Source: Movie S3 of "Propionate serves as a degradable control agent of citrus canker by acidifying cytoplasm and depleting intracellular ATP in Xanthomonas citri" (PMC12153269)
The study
The authors expose Xanthomonas citri subsp. citri, a rod-shaped plant pathogen, to different propionate salts (sodium, potassium, ammonium) and examine how the cells respond, in bulk culture and at the single-cell level.

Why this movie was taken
It is one of a set of four time-lapse movies of wild-type strain CQ13 cells on XVM2 medium agarose pads at 28°C: no propionate (S1), 50 mM sodium propionate (S2), 20 mM potassium propionate (S3, this one) and 5 mM ammonium propionate (S4). Single panel, greyscale transmitted-light image (it looks like phase contrast, but the text provided does not say); no fluorescent marker is mentioned. Cells appear dark on a lighter background. The printed label gives the time and 'treatment with PP' (potassium propionate). The clock runs from 0 to 100 min over 6 frames, so probably 20 min apart. No scale bar is visible in the frames shown.

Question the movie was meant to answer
What do individual cells do over time on a pad containing potassium propionate, in terms of length, shape, number and position?

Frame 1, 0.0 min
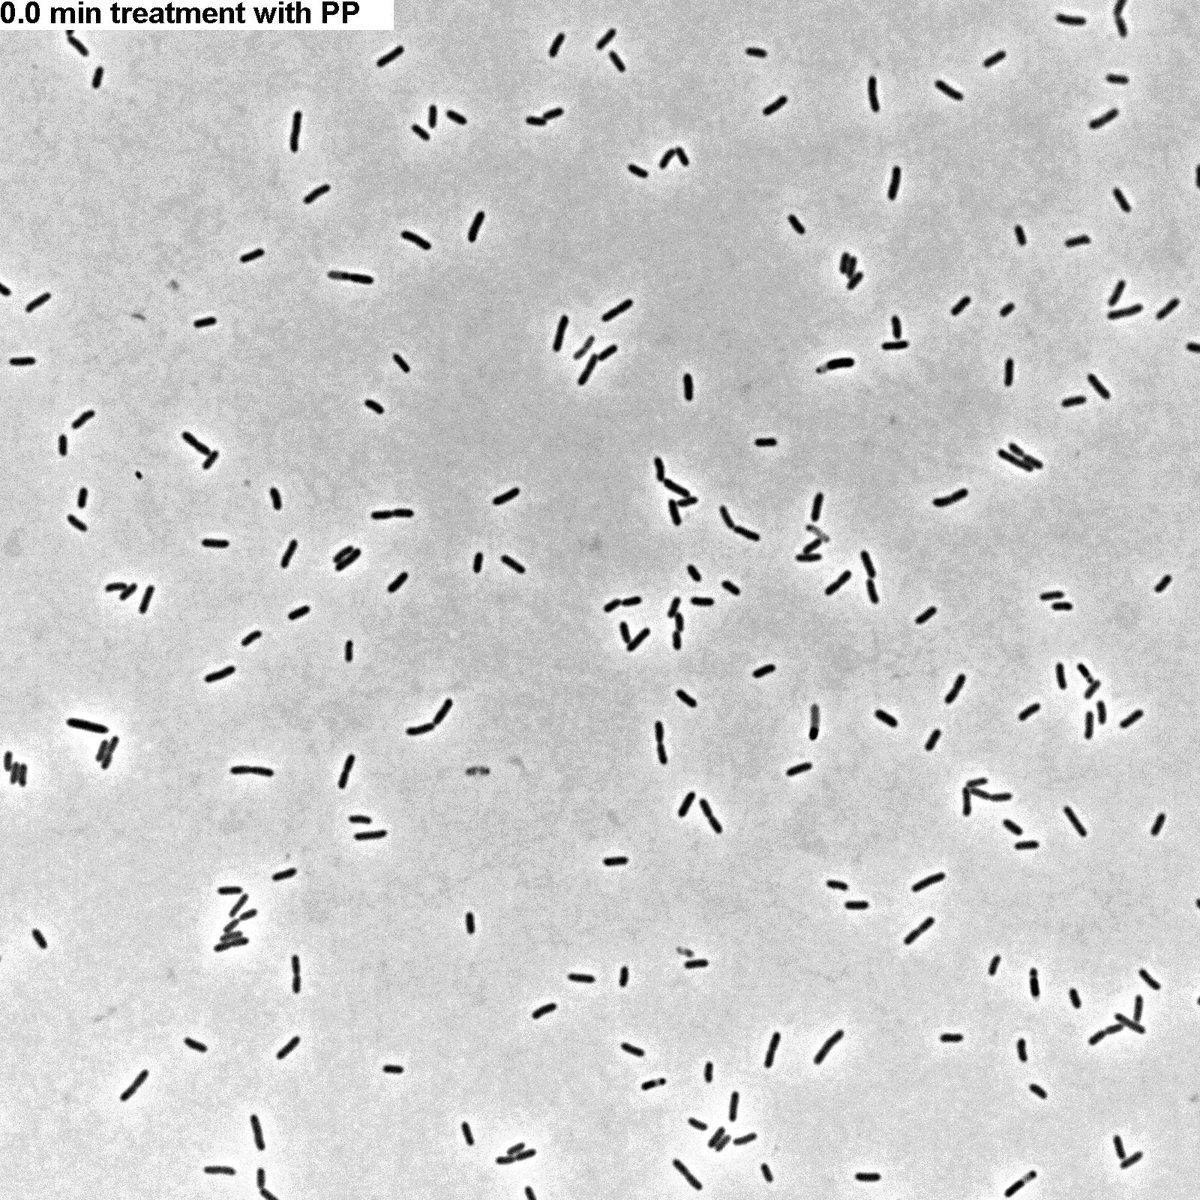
Each rod here is an individual *Xanthomonas citri* cell, a Gram-negative bacterium that normally adds new wall both along its sides and at the division site [PMC5515816], constricts at midcell and splits into two daughters. XVM2 is a minimal medium that mimics the plant apoplast [PMC4427454]. On a pad, growing cells should lengthen, divide and build small clusters of siblings. The experiment asks whether 20 mM potassium propionate changes that. In other bacteria, undissociated short-chain acids cross the membrane and release protons inside [PMC6963744], while propionate converted to propionyl-CoA probably interferes with metabolism [PMC13163199]; whether either acts here cannot be seen.

At time zero the population looks like one caught mid-cycle. Most cells are compact, uniformly dense rods, which suggests intact cytoplasm, and they range from short, probably newborn cells to rods about twice as long. Several are constricted in the middle or joined end to end, some bent at the junction, so they were dividing or had recently divided. A few are already pale, or pale along only part of their length, as if the cytoplasm had leaked out or shrunk away from the wall. How long these cells met propionate before the clock started is not stated, so that state cannot be credited to propionate or cleared of it. The rods are also about a quarter shorter than those in the first untreated frame, so the two populations may not start in the same growth state. Growth and motility cannot yet be judged.

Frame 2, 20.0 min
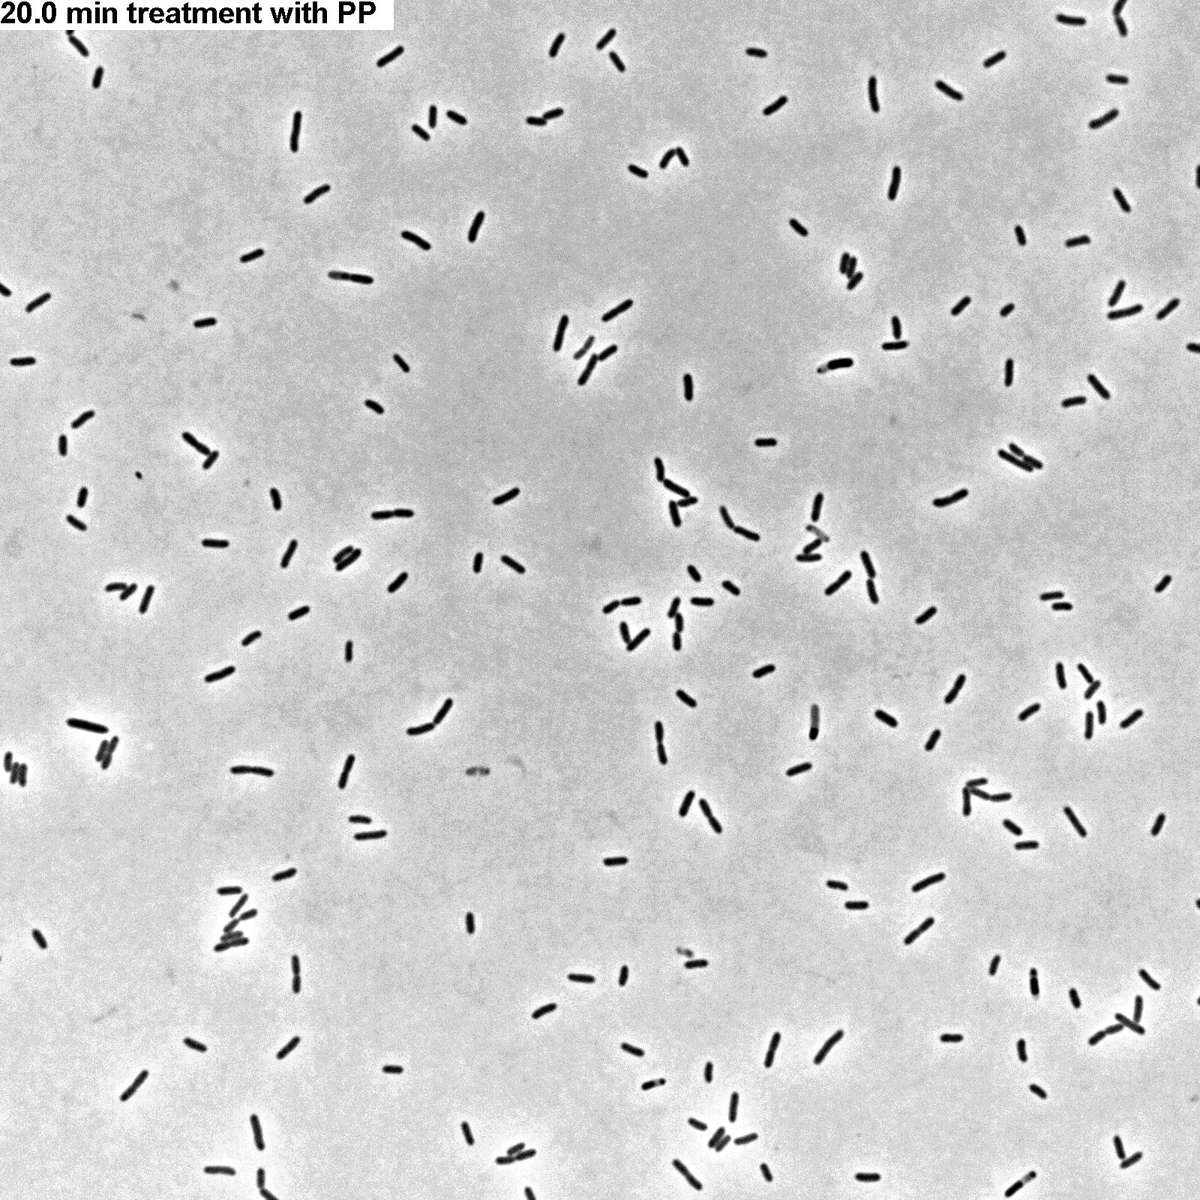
The cells show no measurable growth or division over these 20 minutes. The same rods keep the same lengths to within a percent or two, and the constricted or end-to-end pairs have neither clearly deepened their constrictions nor moved apart. On the untreated companion pad, rods are already about 4% longer after 20 minutes and cover about 7% more area, so XVM2 itself does not impose a lag on this strain. The simplest reading is that propionate is holding back wall synthesis and division, although these shorter rods may have come from a slower growth state, and 20 minutes is a small part of a cycle: *X. citri* doubles in about two hours in rich broth and about five in another minimal medium [PMC5515816].

Envelopes also seem to be holding: intact cells remain dense, and the pale or partly emptied ones are those already pale at the start. That argues against rapid, widespread lysis, although dense cells need not be metabolically active. One isolated rod turns by roughly ten degrees and shifts slightly, probably passively. The others stay put, but the agarose confines them, so this says little about flagellar function.

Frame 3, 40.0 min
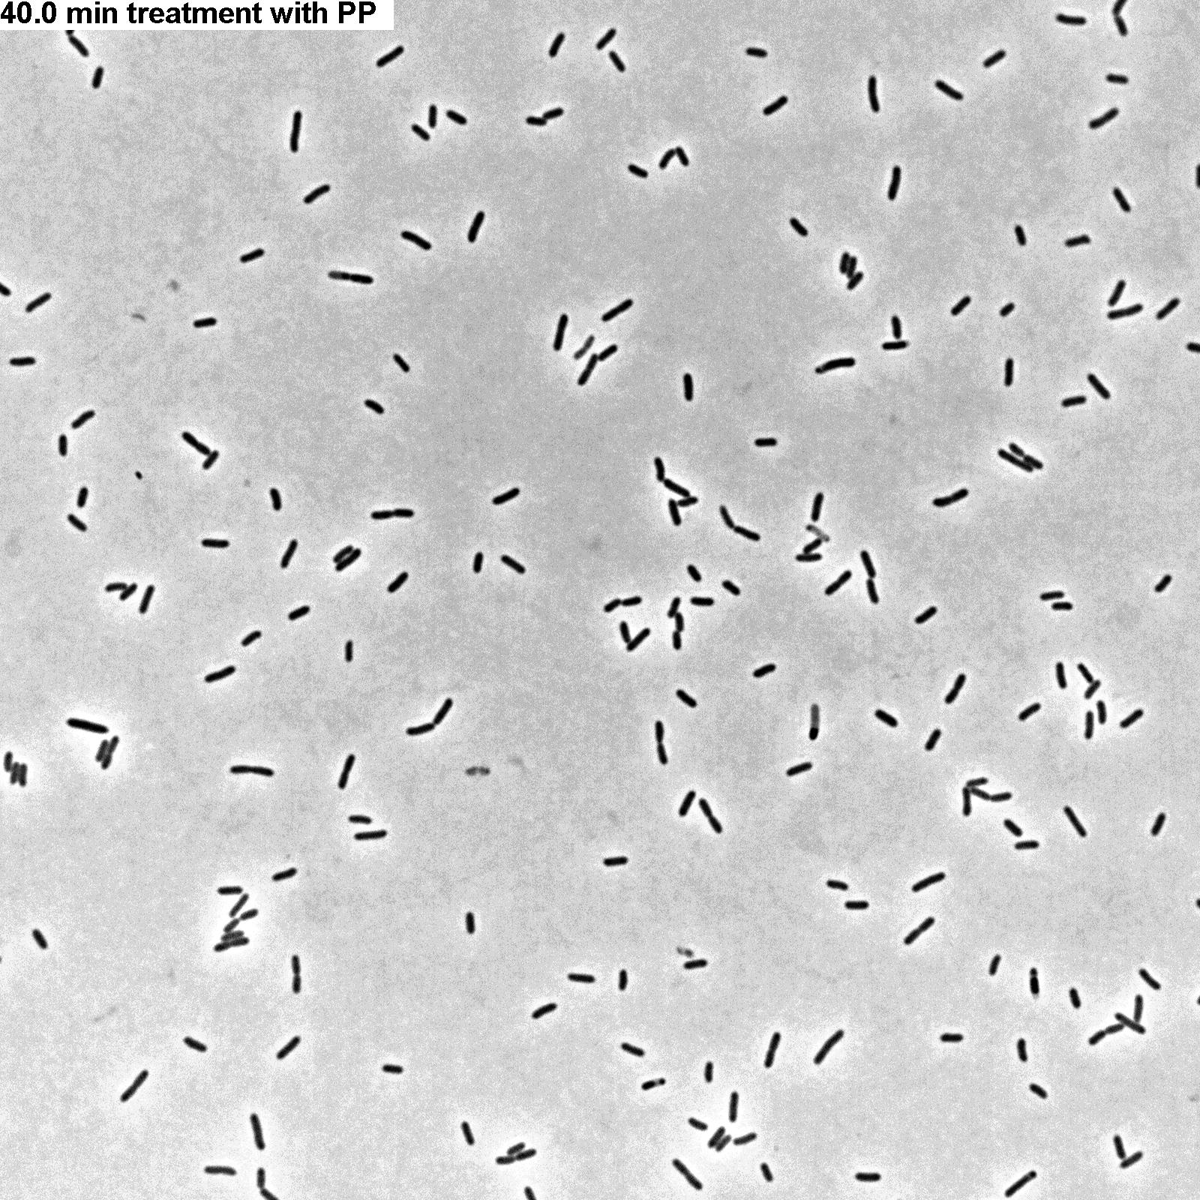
Growth and division still appear stalled, but a couple of damaged-looking cells have refilled. One rod whose pole was pale at 20 minutes is now dense along nearly its full length, within much the same outline, and another rod near the lower edge has lost its pale band. The likeliest explanation is reversed plasmolysis: the cytoplasm had shrunk from the wall and has re-expanded as water and turgor returned, perhaps with help from potassium uptake, as in *E. coli*, where volume recovers over 15 to 20 minutes after osmotic shock [PMC3325977]. A change in tilt or focus is less likely, because neighbours stay unchanged. Other pale cells, including one dense at only one end, have not refilled and may be truly damaged, and in a constricted rod the pale gap at one pole has widened since the start, so not every cell is moving toward recovery.

Elsewhere, rods keep their lengths and constricted pairs remain joined, with no new lysis evident. Untreated cells have lengthened by about a tenth by this age, so arrest or marked slowing under propionate is now likelier than a lag imposed by the medium.

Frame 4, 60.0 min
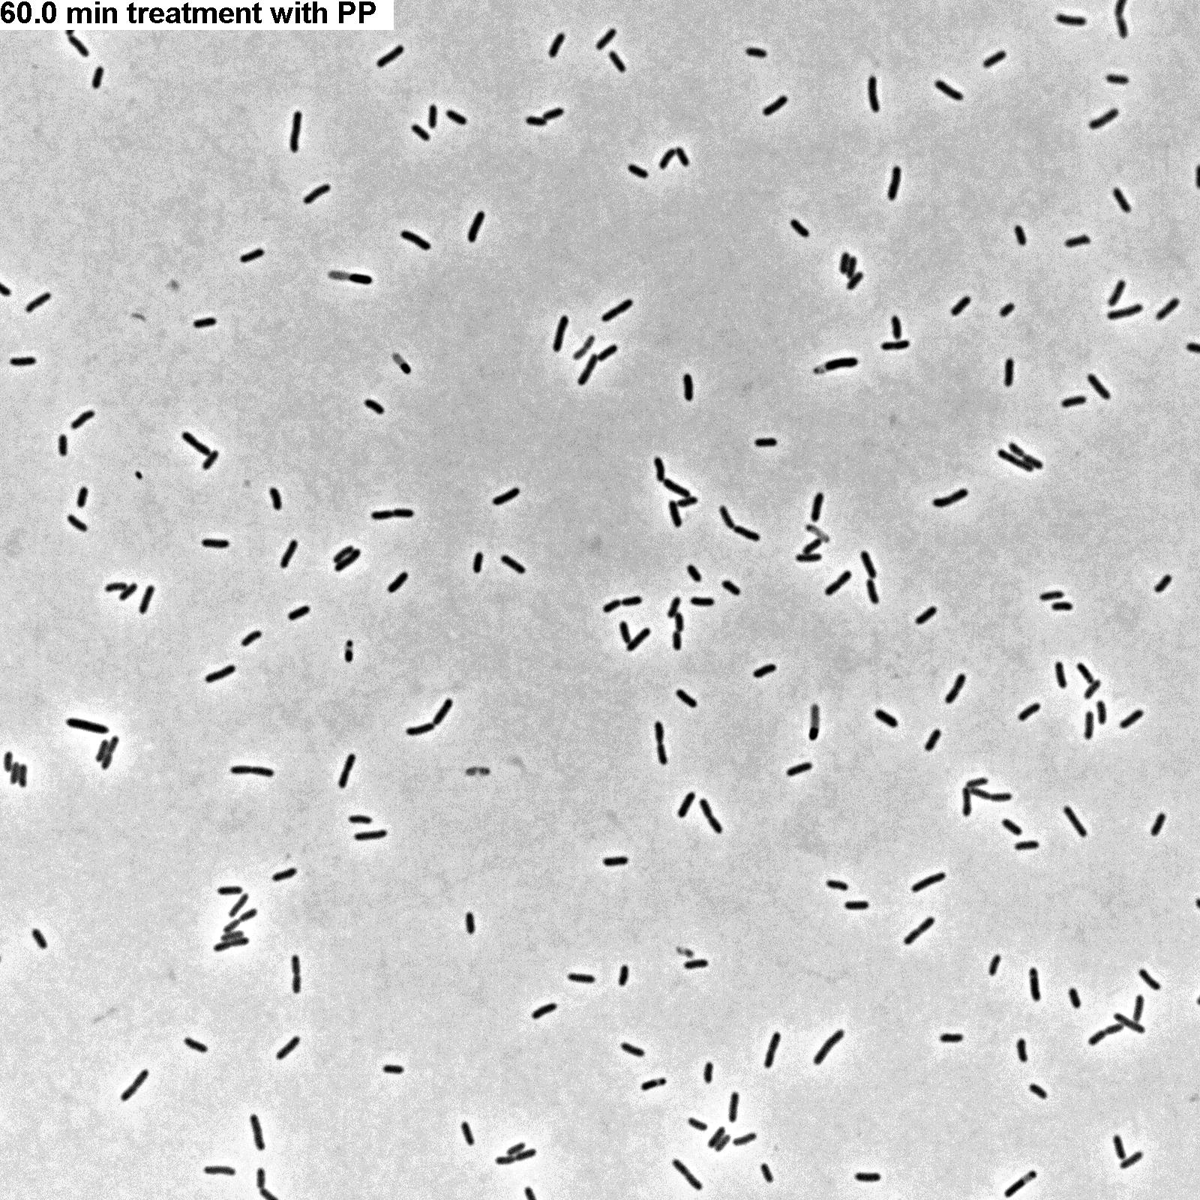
In a handful of scattered cells the cytoplasm now pulls back from the wall, while most neighbours stay dense. A short rod that was uniformly dense at 40 minutes is pale over half its length, and another small rod has a pale gap nearer one pole. Both rods that had refilled by 40 minutes have retracted again, one at its pole and one in the same band as before. Their outlines change little and the remaining cytoplasm stays very dense, which fits plasmolysis, or localized shrinkage, better than bursting. In one constricted pair, the half that had been slightly paler throughout has faded up to the junction while its partner became denser. A finished septum could have let one daughter fail alone, but contents drawn into the partner through a still-open constriction would look the same.

The constricted rod whose polar gap had been widening has filled to its tip, so cells move both ways in the same interval. Propionate-weakened ion balance could cause this, but so could a change in pad moisture. Rods across the field also look a few percent thinner than at 40 minutes, which may be focus or slight shrinkage.

Intact rods still have not lengthened, and no joined pair has clearly separated, whereas untreated rods are by now about a fifth longer. An hour without measurable growth favours arrest or severe slowing over a lag due to the medium.

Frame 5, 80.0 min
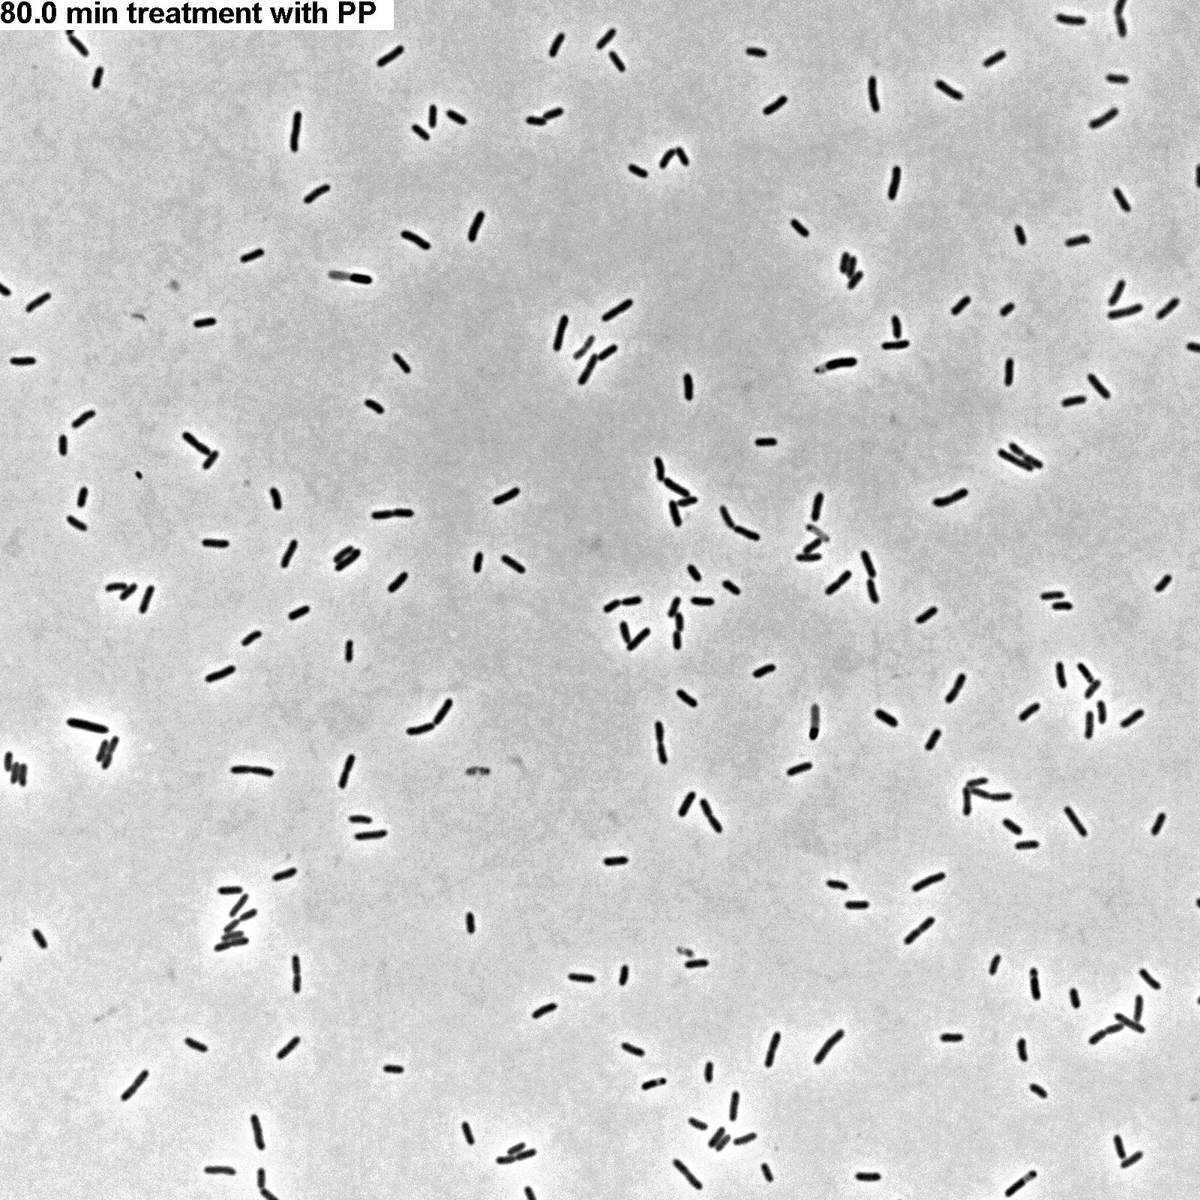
Two cells that had drawn their cytoplasm back from the wall by 60 minutes have regained it. The short rod that was pale over half its length and the small rod with a pale gap nearer one pole are both dense from end to end again, within nearly the same outlines. That is re-expansion, not growth, and it implies a membrane sealed well enough to restore turgor, probably by taking up solutes and then water. Their retraction was therefore transient, most likely plasmolysis, not the start of lysis. Steady pad drying now looks a poorer explanation, because it should not reverse in these cells while neighbours stay unchanged; a brief failure of ion balance in single cells is possible, but propionate's role is unproven.

The two rods that refilled at 40 minutes and retracted at 60, the half-faded pair and the pale ghosts have not recovered, so their damage may last longer. Elsewhere, rods have neither lengthened nor separated. Untreated cells at this age are visibly splitting, with about a fifth more separate rods than at the start and a third more cell area, so 80 minutes without growth is a clear departure from normal behaviour in this medium.

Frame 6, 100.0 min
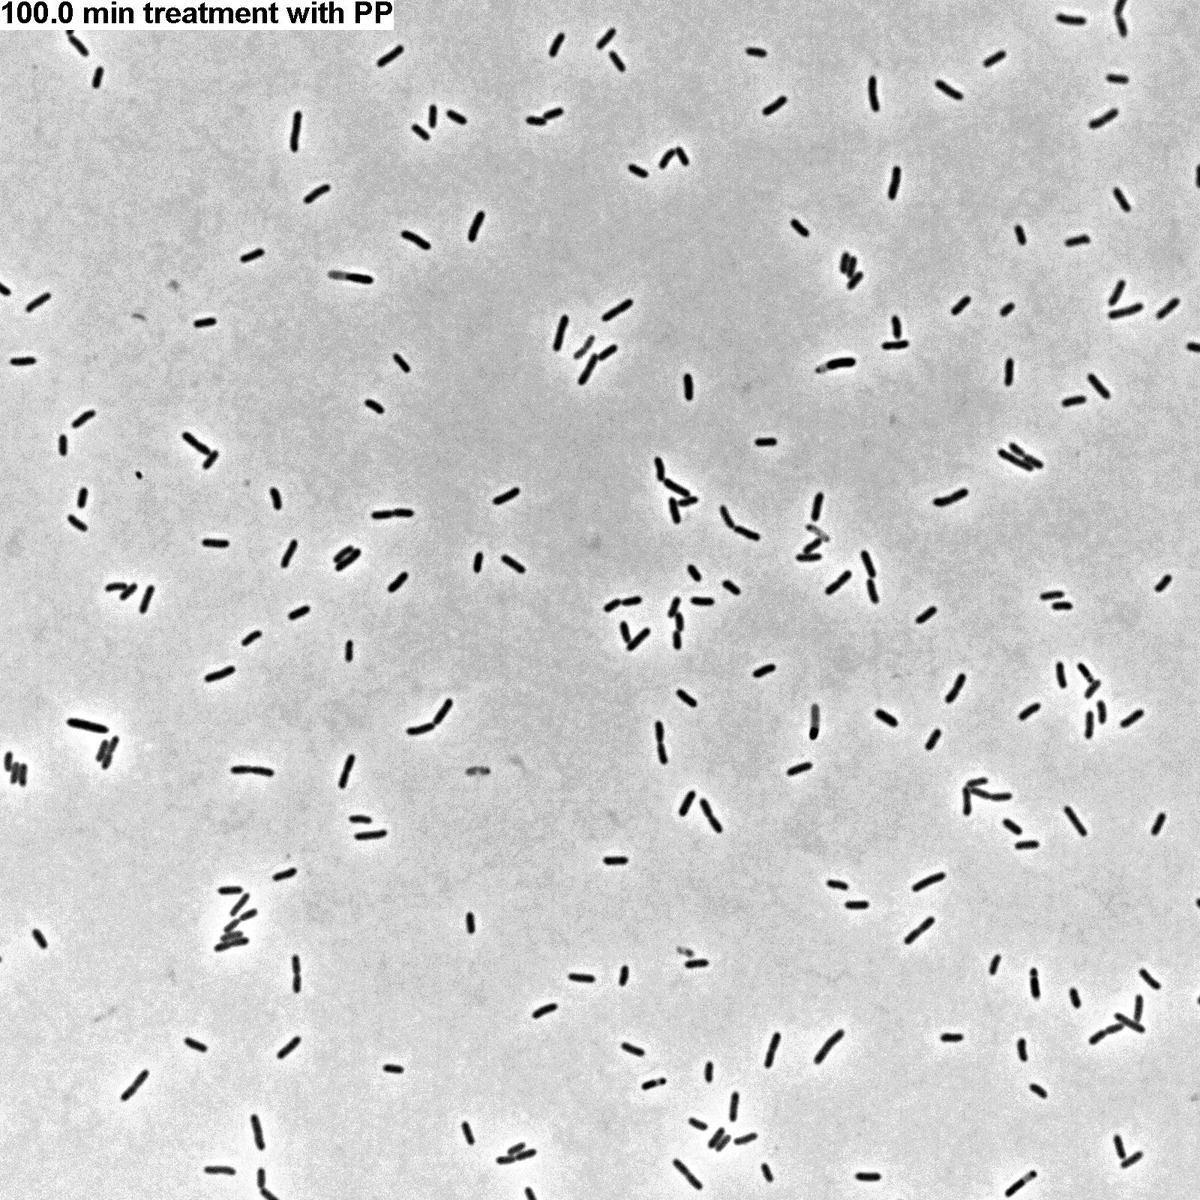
The population ends much as it began: intact cells persist without visible growth or division. Dense rods keep their lengths to within about two percent, and joined pairs keep their bends and constrictions without splitting. Over the same 100 minutes untreated cells increase their area by about half and divide into small sibling clusters, so the medium allows prompt growth and the evidence favours arrest or severe slowing of wall synthesis and division here, rather than widespread lysis. Dense cells may be dormant, slowly metabolizing or recently dead.

The half-faded pair is regaining ground: its dense region now reaches a little past the constriction into the pale half, within almost the same outline. This fits partial re-expansion of cytoplasm, and a boundary that crosses the junction argues that no finished septum seals the halves, though a small focus change could exaggerate it. In the opposite direction, the constricted rod that filled to its tip by 60 minutes is pale at that tip again. The rod dense at only one end, the two that retracted again at 60 minutes and the pale ghosts remain unrecovered. Sodium and ammonium propionate pads show the same stall, which points to propionate more than to potassium, but whether it acts through acidification or blocked metabolism remains inference.

